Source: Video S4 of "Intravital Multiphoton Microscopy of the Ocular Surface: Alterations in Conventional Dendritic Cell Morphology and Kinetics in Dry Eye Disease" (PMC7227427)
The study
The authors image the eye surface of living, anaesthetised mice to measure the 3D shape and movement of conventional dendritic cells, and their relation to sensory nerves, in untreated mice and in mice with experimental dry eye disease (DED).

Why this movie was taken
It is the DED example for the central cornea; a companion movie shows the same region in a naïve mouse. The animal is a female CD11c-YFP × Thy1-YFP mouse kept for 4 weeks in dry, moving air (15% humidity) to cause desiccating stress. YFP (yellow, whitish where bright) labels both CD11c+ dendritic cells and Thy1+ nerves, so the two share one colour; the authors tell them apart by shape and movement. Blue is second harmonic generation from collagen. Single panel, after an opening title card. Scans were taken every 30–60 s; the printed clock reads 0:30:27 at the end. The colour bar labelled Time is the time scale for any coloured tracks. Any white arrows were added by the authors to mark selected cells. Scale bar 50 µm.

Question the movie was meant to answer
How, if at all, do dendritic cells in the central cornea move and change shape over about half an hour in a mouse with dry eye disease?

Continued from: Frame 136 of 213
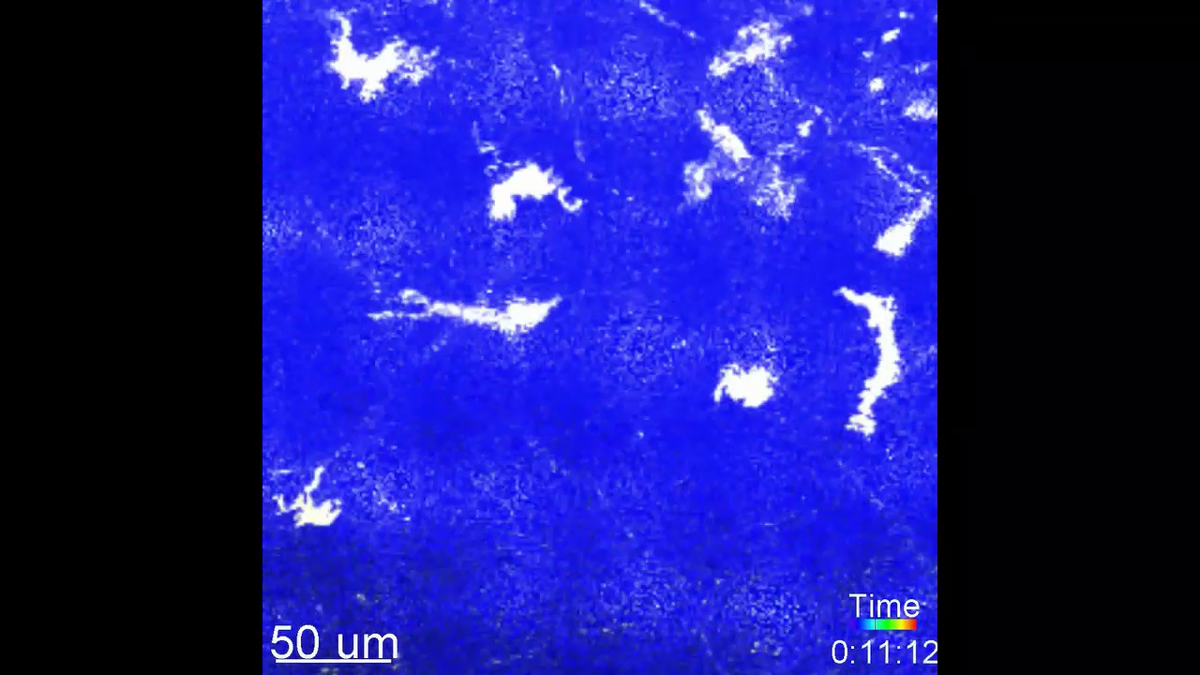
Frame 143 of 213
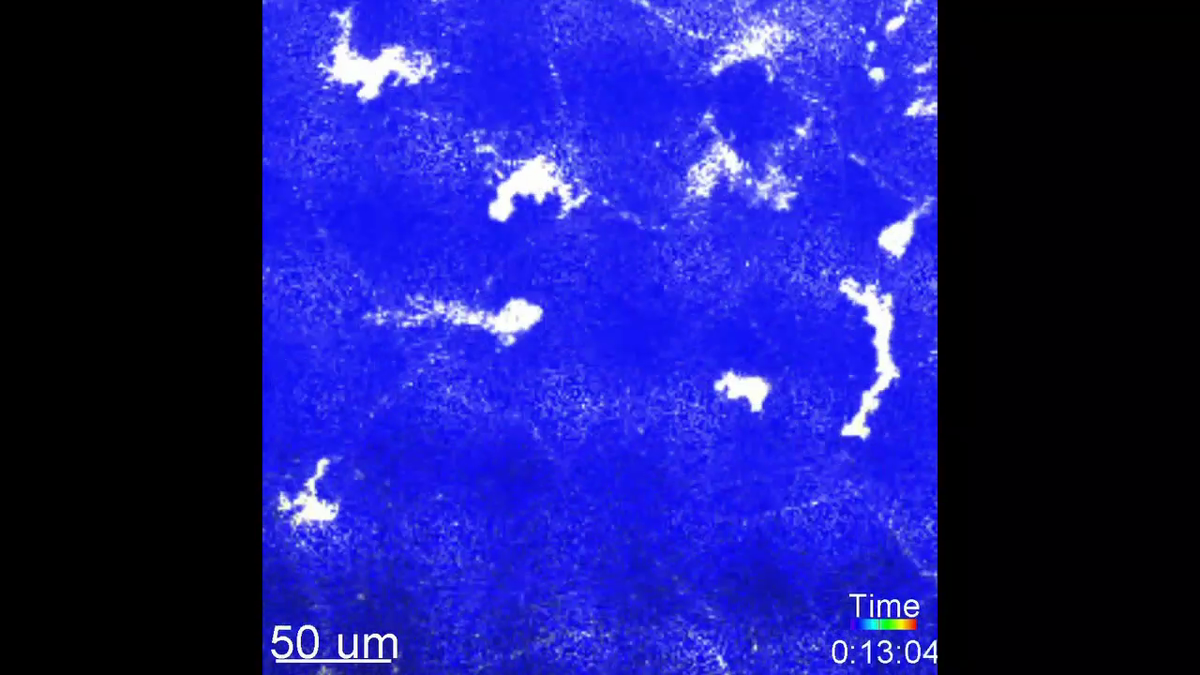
The dendritic cells withdraw several leading processes and round up over these 112 seconds, and two bodies have now shifted. The elongated cell shows this best: its pointed thick end holds until 11:50, becomes a blunt knob by 12:27 and ends roughly 8 µm shorter, with a small bud beneath. Since 8:43 this end has withdrawn about 14 µm, while the thin end has kept the ground it gained earlier. Extension at one end followed by withdrawal of the other is how a crawling cell takes a step; local actomyosin contraction probably pulls the rear in. The long right-hand cell reduces its sideways upper process to a knob by 13:04 without moving its body.

The lower-right marked cell arches, grows blocky with short feet, then ends as a smaller arch; that loss of area could be contraction or tilting in depth. Its centre now lies about 15 µm from where it began after drift is removed. The third marked cell's hook separates by 12:27 and rejoins by 13:04, suggesting a thin bridge moving through focus.

A probable axon appears beside that hook, but the elongated cell's forked tail blurs and the upper-right cells fade at the final time point, so changing focus still limits any claim of contact.

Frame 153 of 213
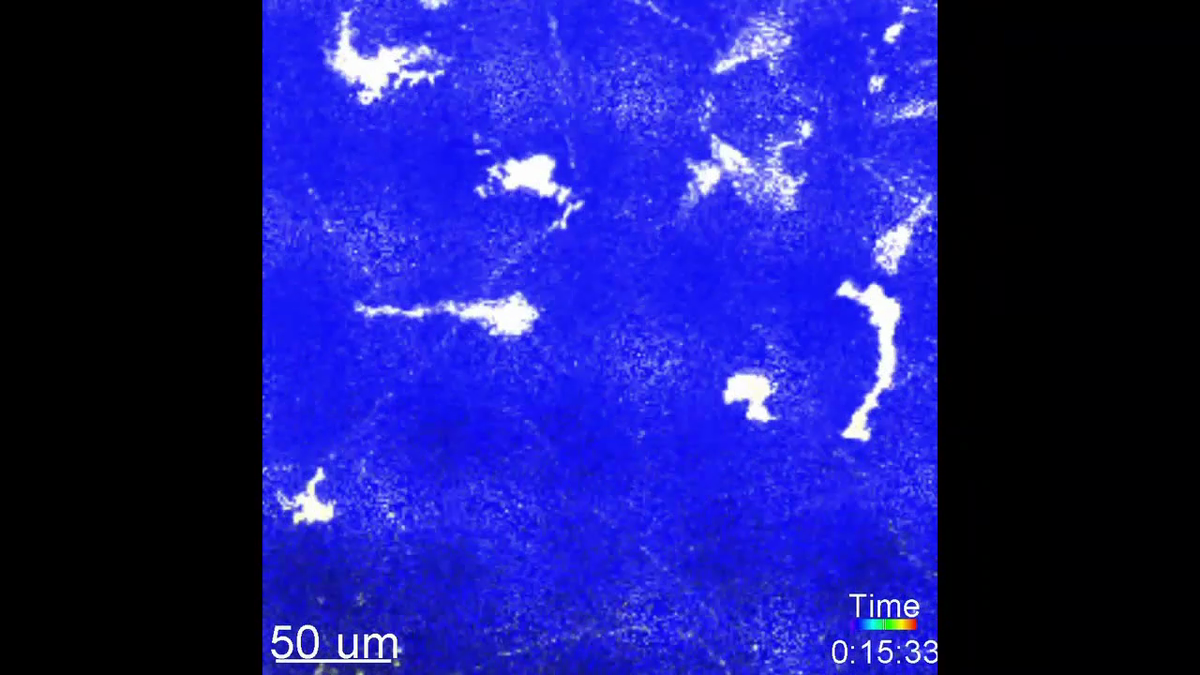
The dendritic cells keep rebuilding their processes, and cells that had rounded up extend again, so that compaction was temporary. The lower-right marked cell shows this best: it regains area, drops a thin process of about 10 µm by 14:18, then thickens it into a short, curved foot beneath a rounded head. Renewed actin growth followed by cytoplasm flowing into the process would explain this order, though tilting in depth could add to the area gain.

The third marked cell's left foot shortens by 14:56 and is gone by 15:33, leaving short prongs on that side and a thin, forked process on the other. The elongated cell spreads its knob into a wedge and holds it in place, while its tail sharpens into one strand that reaches roughly 5–10 µm farther, partly through focus. Coming after the thick end's withdrawal, this fits slow crawling with the thin end leading. The upper-left cell splits its right arm into fine prongs.

Probable axon segments approach the third cell's forked side from above and below, possibly one nerve passing it. The earlier segment beside its hook has faded, so contact remains uncertain.

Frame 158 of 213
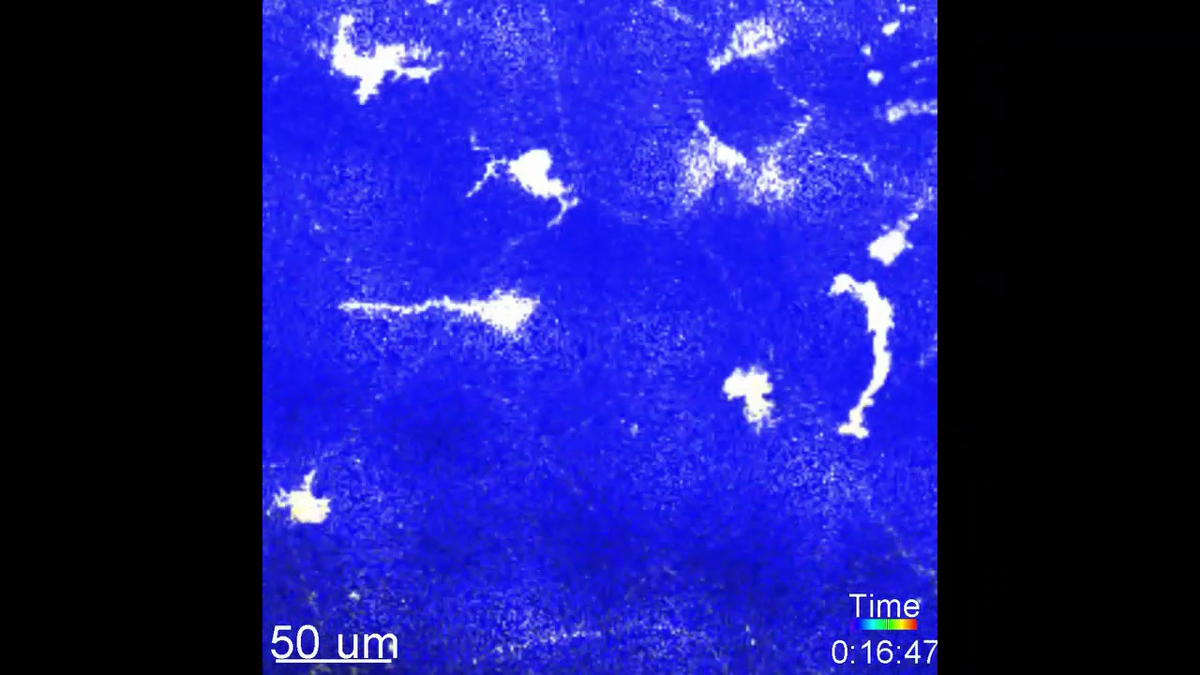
The dendritic cells turn short prongs into longer, thinner processes while most bodies keep their sites. The third marked cell shows this best: by 16:10 the stubby prongs on its left have given way to a slender, branched process, which at 16:47 reaches roughly 15 µm from a smaller, rounder body. Actin-driven extension fed by cytoplasm from the body would fit, though part of the branch may have come into focus. Its forked process on the other side persists, so the cell probes in opposite directions at once.

The elongated cell's tail looks broken at 16:10, then forms a continuous strand several micrometres longer at 16:47, while its thick end stays put. This step alone is stretching, but since 8:06 the thin end has gained about 20 µm and the thick end has withdrawn about 15 µm, so the whole cell has crawled, thin end first. The lower-right marked cell briefly narrows to a waist and then fills it, the lower-left cell becomes compact with a shorter finger, and the club-shaped cell rounds up as its stalk thins.

The upper-right cells merge into a grainy star and separate again, and probable axon segments near the third cell fade, so depth shifts still obscure nerve contact.

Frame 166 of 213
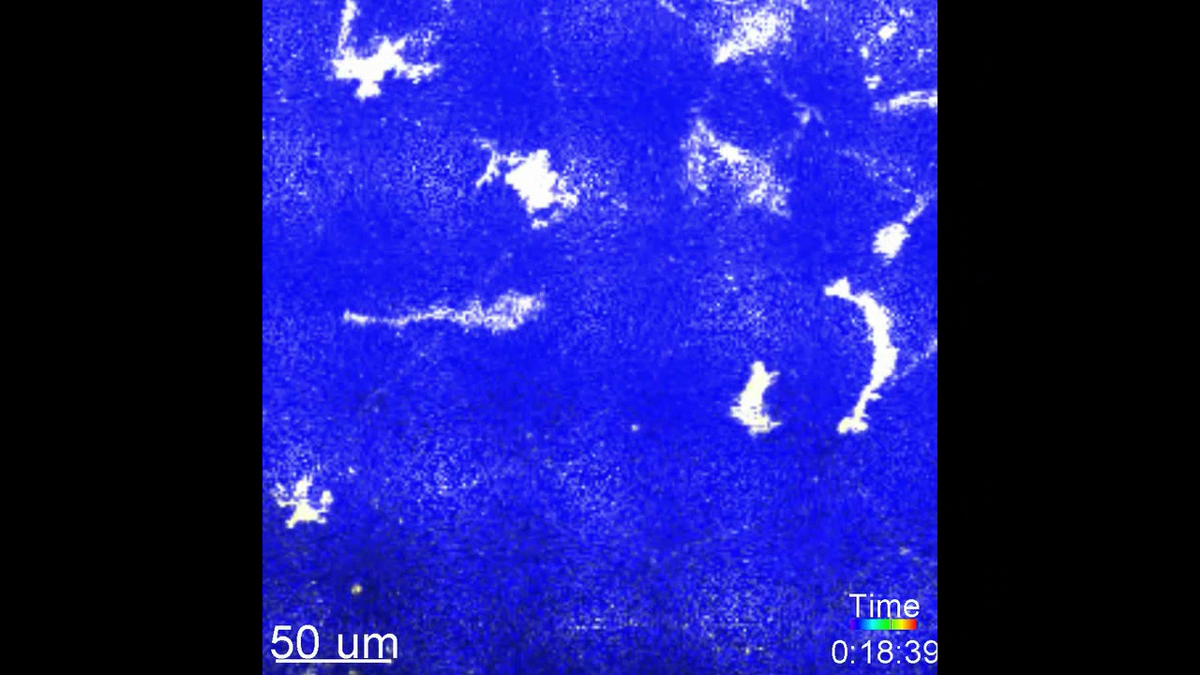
The dendritic cells switch again between compact and branched forms. The lower-left cell shows this best: it is compact at 16:47, tapers toward its finger by 17:25, pushes out side lobes by 18:02 and is a small star of short arms at 18:39. Its core shrinks as the arms appear, so actin-driven protrusions are probably filled from the body.

The third marked cell keeps its processes longer. Its slender left branch bends upward by 18:02 and loses part of its longest tip, but it is still attached at 18:39, two and a half minutes after it was first clear. Its opposite fork breaks into pieces as the body broadens; because grain covers that side, a change of focus could explain the breaks as well as withdrawal. The lower-right marked cell hollows into a crescent, then stands upright on a spread base. The upper-left cell lengthens its upper arm by at least 7 µm, to the field's edge.

By 17:25 the beaded probable axon lines up with the lower-left cell's finger, then fades along the same path. Contact is possible but unproven; the elongated cell's late dimming also suggests a depth shift.

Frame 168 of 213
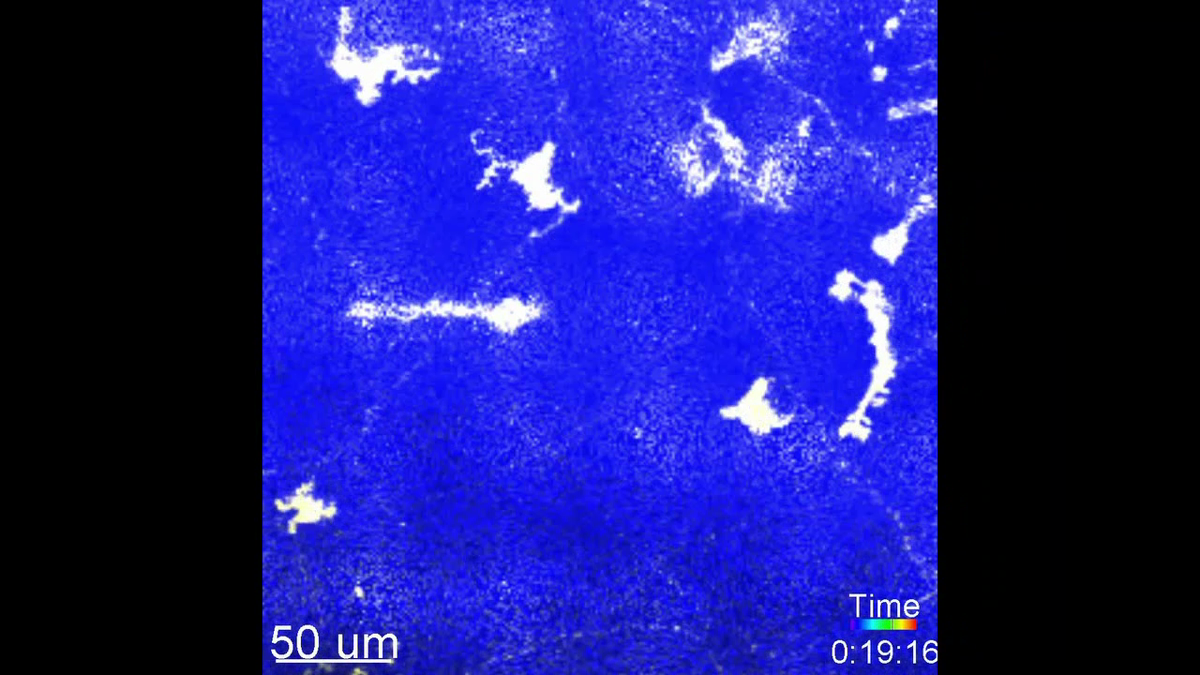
The dendritic cells again trade arms for bulk, each on its own schedule. In 37 seconds the third marked cell tightens into an angular body, and the thin process at its lower foot, which had shown only as pieces, becomes a continuous curve roughly 15–20 µm long, while its left branch curls at the tip. The curve lies where the earlier fork was, so it is probably the same process, lengthened or back in focus, rather than a new outgrowth. The lower-left cell instead shortens its star arms as its core fills, and the lower-right marked cell lowers its upright body into a triangle about 30 µm wide with arms on opposite sides. Its centre has now come back about 10 µm from its farthest point at 13:04, so this cell is wandering to and fro. Cytoplasm probably flows between body and processes as actin and myosin activity shifts locally.

The elongated cell's thick end brightens into a compact diamond and its tail broadens, but both ends hold position, so its earlier dimming was probably at least partly focal.

A different beaded line, probably an axon, emerges below the long right-hand cell as the one beside that cell fades, again fitting a depth shift and leaving contact unproven.

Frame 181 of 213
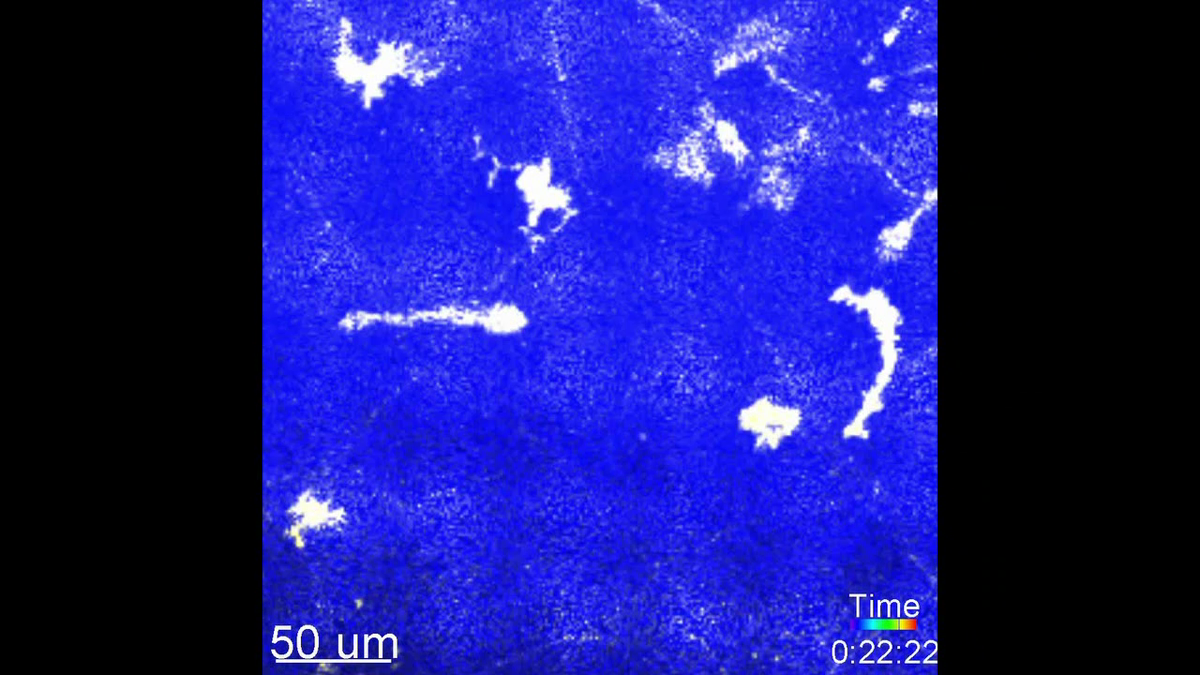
The dendritic cells reshape at different rates, and two of them also move. The lower-left cell and a small stationary fleck beside it shift together by 4–5 µm, which is drift, but a fleck in the middle of the field hardly moves while the lower-right cell shifts about 5 µm past it, bringing that cell back close to where it began. The third marked cell drops a second foot by 21:45, which meets its curved lower process by 22:22 and almost encloses a gap of about 10 µm, while its left branch thins but persists. The earlier curved process faded at 19:53 and later returned, so part of this ring may reflect focus.

The elongated cell's thick end holds its tip until 20:31, then rounds and pulls back about 8 µm, probably by actomyosin contraction, while its tail reaches a few micrometres farther. Since 8:06 each end has moved about 20 µm the same way at nearly constant length, so this is steady crawling in small, alternating steps. The lower-left cell gives up its star arms, forms a wedge, then broadens above one persistent foot; the lower-right cell gathers its opposing arms into a lobed mass.

A probable axon now meets the club-shaped cell's stalk, while another appears above the third cell. Contact remains unproven because several lines change together.

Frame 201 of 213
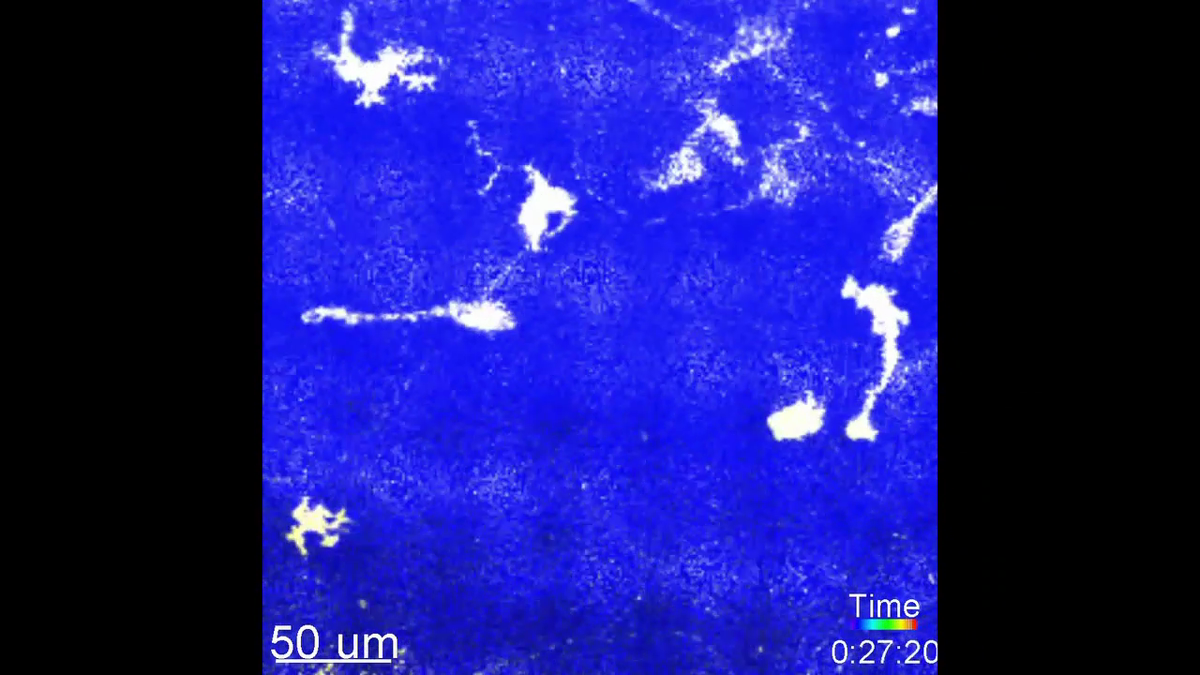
Two dendritic cells now travel clearly while they reshape. The lower-right marked cell makes the sharpest move: from about 24:14 it draws in its lower foot, becomes a compact oval and moves roughly 10 µm toward the long right-hand cell, about halving the gap, while the stationary fleck moves only 1–2 µm. It had been close to its starting position, so this step takes it into new ground.

The elongated cell's crawl continues. Its tail advances slowly until 25:29, then gains about 8 µm by 26:43. Its thick end pulls back about 5 µm as its bulk follows the tail, so the cell stretches to roughly 90 µm before its rear catches up. Actin growth at the front with actomyosin contraction behind would fit, though neither is labelled.

The lower-left cell instead splits into slender arms without travelling far, while the third cell's ring opens and recloses. A probable axon lines up with that cell's foot and crosses near the elongated cell's thick end; overlap alone cannot show contact.

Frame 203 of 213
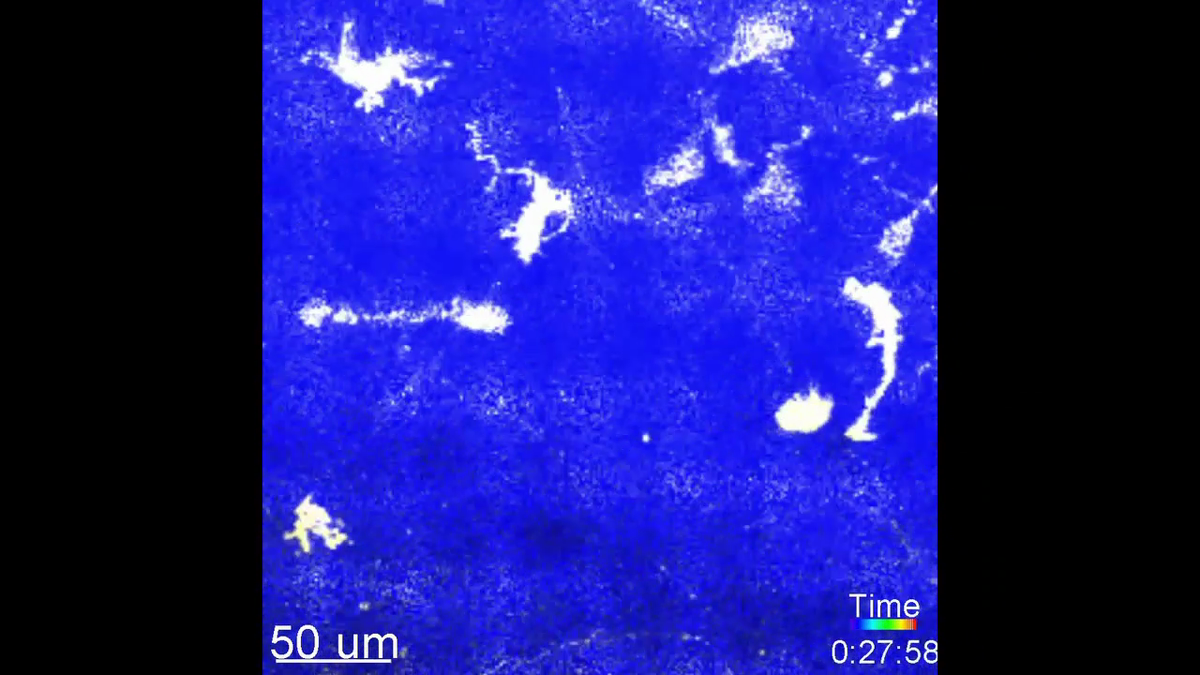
The lower-right marked cell keeps travelling. In 38 seconds its compact body moves about 5 µm further, obliquely toward the long right-hand cell, while the small stationary fleck moves only about 1 µm. Its rounded form, with fine bristles at the upper edge and no long arm ahead, would fit contraction-driven, amoeboid crawling, although the path is still short. The elongated cell adds little: both ends shift 1–2 µm the same way, close to drift.

The third marked cell instead remodels in place, lowering and thickening its foot by roughly 5 µm as short spikes appear beside it. A strand that looked detached now joins the body through a continuous bridge, so it is probably this cell's own branch, regrown or refocused. The lower-left cell draws its right-hand arms into an arch with splayed feet.

The probable axon at the third cell's foot has vanished and the upper-right cells have separated, again suggesting a depth shift, so nerve contact remains unproven.

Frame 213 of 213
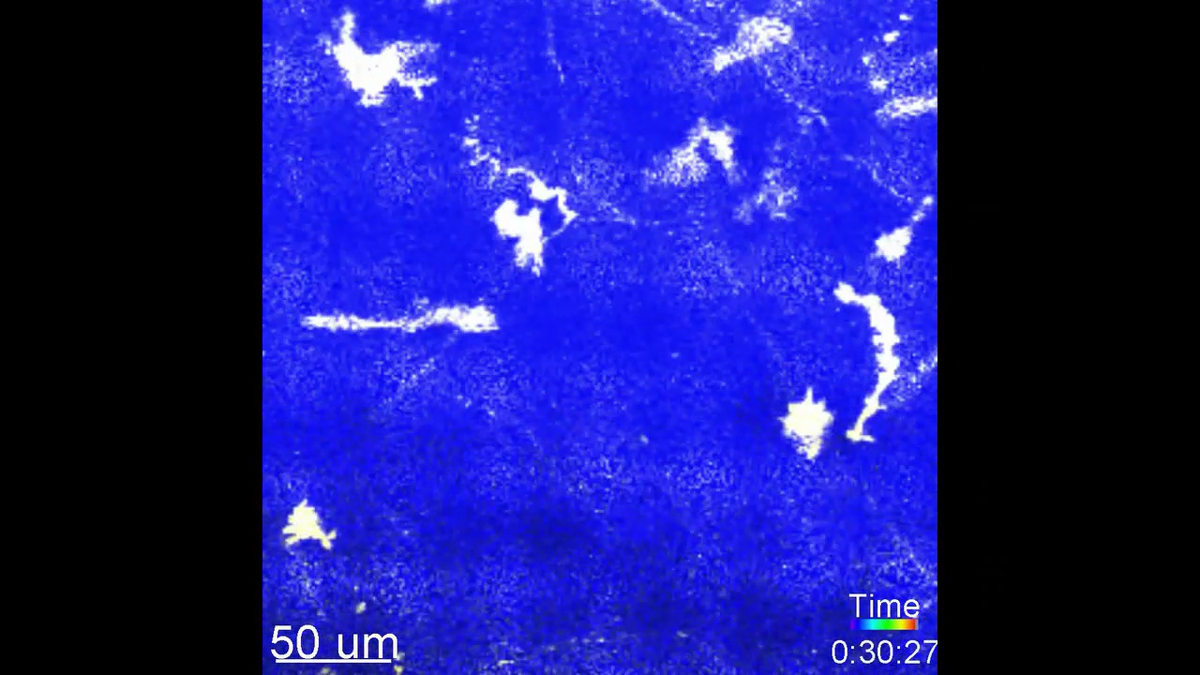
The lower-right marked cell stops closing on the long right-hand cell and returns to probing: its compact body rounds up, raises a spike of several micrometres by 29:49, then shortens it as a lower foot appears. The roughly 5 µm downward change in its centre partly reflects that foot. It does not go back: its centre ends about 15 µm from where it started the movie, after a longer path out and back. The elongated cell draws in its thick end by about 5 µm while its tail holds position, so the rear catches up after the tail's last advance, completing another crawling step.

The third marked cell opens its ring and gathers its bulk below, leaving that mass linked by a thin strand to its branch; the lower edge hardly advances, so this is mostly redistribution. The upper-left cell withdraws a fine arm of about 10 µm, and the lower-left cell briefly stretches its arms before becoming compact. Local actomyosin contraction probably drives these withdrawals.

Over half an hour, then, these dry-eye dendritic cells reshape continually, and some also travel: the elongated cell has gone about 35 µm since 8:06, while the upper-left and long right-hand cells have kept their sites. One field cannot show that dryness causes this, and changing focus still leaves nerve contact unproven.

